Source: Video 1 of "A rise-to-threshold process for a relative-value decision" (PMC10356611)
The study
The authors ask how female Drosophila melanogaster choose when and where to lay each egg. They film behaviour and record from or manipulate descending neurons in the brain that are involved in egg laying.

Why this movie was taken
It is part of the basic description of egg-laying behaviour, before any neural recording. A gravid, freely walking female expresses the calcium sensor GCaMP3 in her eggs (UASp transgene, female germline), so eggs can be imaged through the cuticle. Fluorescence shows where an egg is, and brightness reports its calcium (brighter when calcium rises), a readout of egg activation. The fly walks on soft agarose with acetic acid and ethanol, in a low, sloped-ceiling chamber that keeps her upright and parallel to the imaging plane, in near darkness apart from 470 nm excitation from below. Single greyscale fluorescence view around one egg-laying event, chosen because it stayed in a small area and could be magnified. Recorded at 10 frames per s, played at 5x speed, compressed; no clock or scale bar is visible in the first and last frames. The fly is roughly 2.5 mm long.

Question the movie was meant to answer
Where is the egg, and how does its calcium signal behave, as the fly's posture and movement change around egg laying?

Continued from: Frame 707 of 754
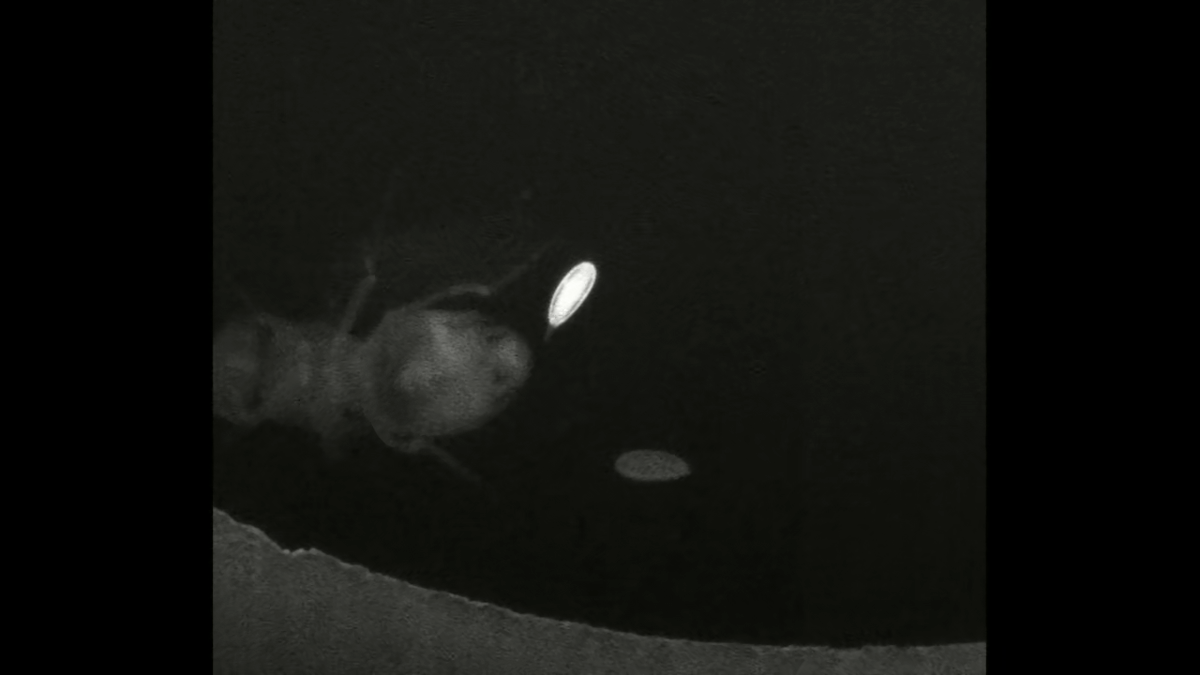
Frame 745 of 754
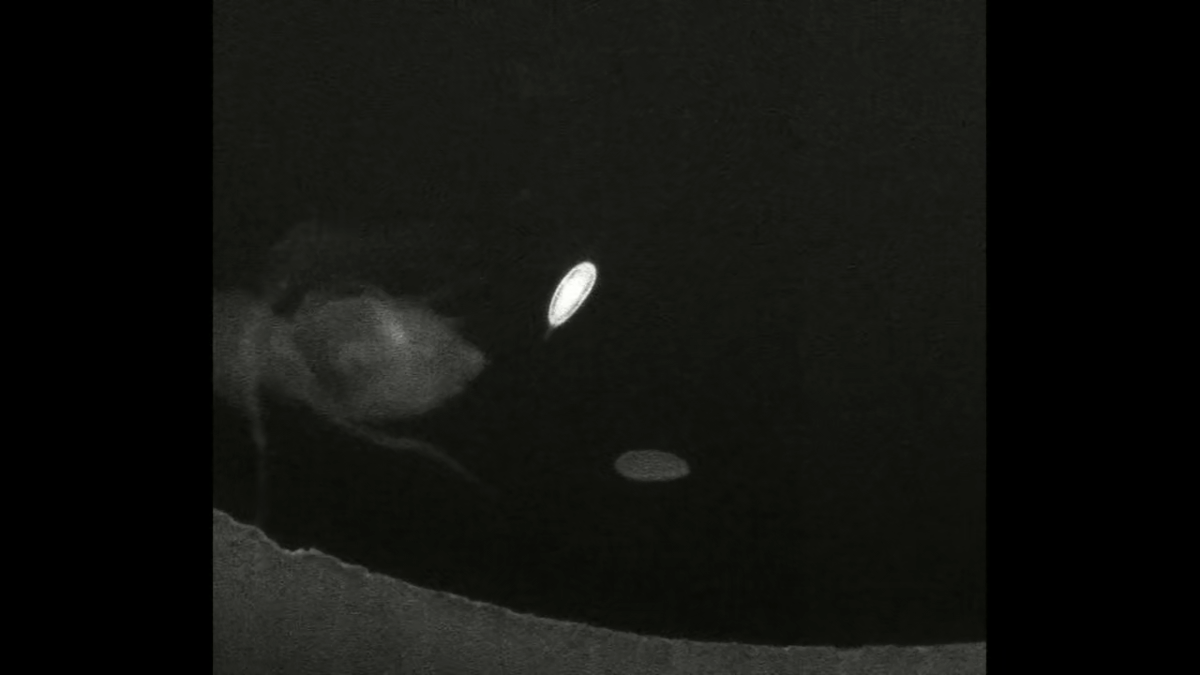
The female pauses briefly beside the new egg, then walks off, leaving it to develop on its own. She first swings her head and thorax about 20 degrees away from the bordering surface and stands with both hind feet planted while her abdominal tip alternates slightly between pointed and blunt. She may be resetting the genital plates and uterine muscles after expulsion. Her hind legs do not visibly groom the ovipositor, and no stretch or held squeeze suggests that another ovulation has begun.

She then swings back and steps forward, carrying her tip away by more than half an egg length. The hind leg nearer the new egg leaves its foothold while the opposite one stays stretched behind, as in ordinary stepping.

The patch in her tip fades as the abdomen tapers, with no oblong behind it, so an empty uterus is now likelier. GCaMP3 stays high in the new egg and low in the older one, so calcium recovery probably takes longer than this movie shows.

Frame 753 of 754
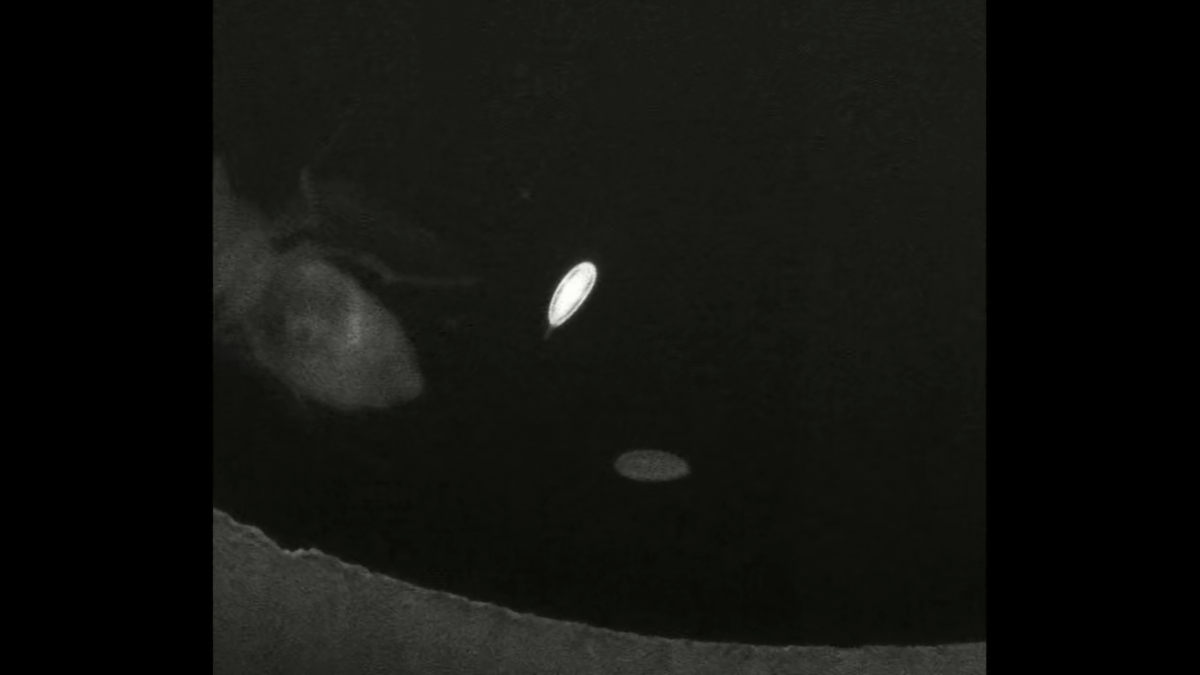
The female walks on and turns away, with no sign that she is attending to the new egg or preparing another. She first steps straight ahead while the hind leg nearer the bordering surface swings forward. She then pivots fast, swinging her thorax about 40 degrees away from that surface, while the opposite hind foot stays planted between her and the egg as a support. Her middle leg reached close to the border just beforehand, so touch may have prompted the turn, but ordinary exploration would look the same.

Her tip becomes blunt again without a bright spot or oblong behind it, further supporting an empty uterus. Stretching and squeezing have not resumed, so the next ovulation has not visibly begun.

GCaMP3 stays high in the new egg and low in the older one. Overall, calcium probably rose while the egg was in the uterus, before the renewed walking and expulsion, and stayed high after laying; the dim older egg suggests it later falls.

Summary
A female's body and reproductive-tract muscles move an egg into the uterus, hold it there and expel it, while the egg itself activates. Times assume every recorded frame was kept (10 frames = 1 s).

She explored beside an older, GCaMP3-dim egg, then stood and stretched her abdomen (by frame 137, about 14 s). By about frame 190 (19 s) she had clamped its rear into a neck, probably during ovulation. From about frame 220 (22 s) the neck alone brightened, roughly doubling by frame 335 (33 s) and then levelling off: an egg, probably in the uterus, with rising calcium. Calcium entry as the egg swells is known from other work (PMC8331238). She held the egg for about 30 s while standing, first easing the squeeze, so that the egg slid slightly inward, then squeezing it in two rhythmic bouts (517–577 and 619–633).

She then walked and turned (frames 639–671, 64–67 s), narrowed her tip and expelled the egg by frame 685 (68 s). By frame 707 (71 s) she had separated from it. The new egg stayed bright to the end (75 s), and her abdomen showed no second bright egg.

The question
The movie answers this partly. It clearly shows an egg just inside the outlet by frame 325, carried through a standing phase (to 633) and a walking phase (639–671), then laid (671–685). GCaMP3 rose after the stretch, in a held squeeze and before the renewed walking, so calcium probably rose in the uterus; it was still high after laying (685–753).

The low-calcium egg cannot be separated from abdominal glow earlier, so its passage from the ovary is not visible, and a calcium rise beginning deeper in the tract could be missed. Depth, tilt and overlying tissue also alter brightness inside her, and exit itself unmasks the egg. The visible part of the egg brightened almost together, so no wavefront can be followed, and this is one event.

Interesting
First, stretching preceded clamping, and the egg brightened only once the clamp was held (137–335). This could be a motor sequence that draws in and seats the egg, triggering activation. I am moderately sure of the order, not the cause; pressure alone does not start the wave in isolated eggs (PMC4400597). Blocking octopamine signalling or oviduct muscle, with a calcium-independent egg marker, would test it.

Second, she squeezed the egg toward the outlet more than a dozen times, often about half a second apart, and drew it back each time without laying (517–633), then walked. These could be seating movements, failed expulsions or feedback that starts a search. The rhythm is clear; its meaning is a guess. Counting squeezes across substrates and silencing uterine mechanosensory neurons could separate these.

Third, the new egg stayed bright almost throughout for the 7 s after exit, while the older egg was dim. Calcium recovery probably takes longer than this, as it takes minutes in isolated eggs (PMC4400597), though near-saturation hides small changes and the older egg's age, fertilisation and GCaMP3 content are unknown. Ratiometric imaging of laid eggs for many minutes, with and without sperm, would measure it.

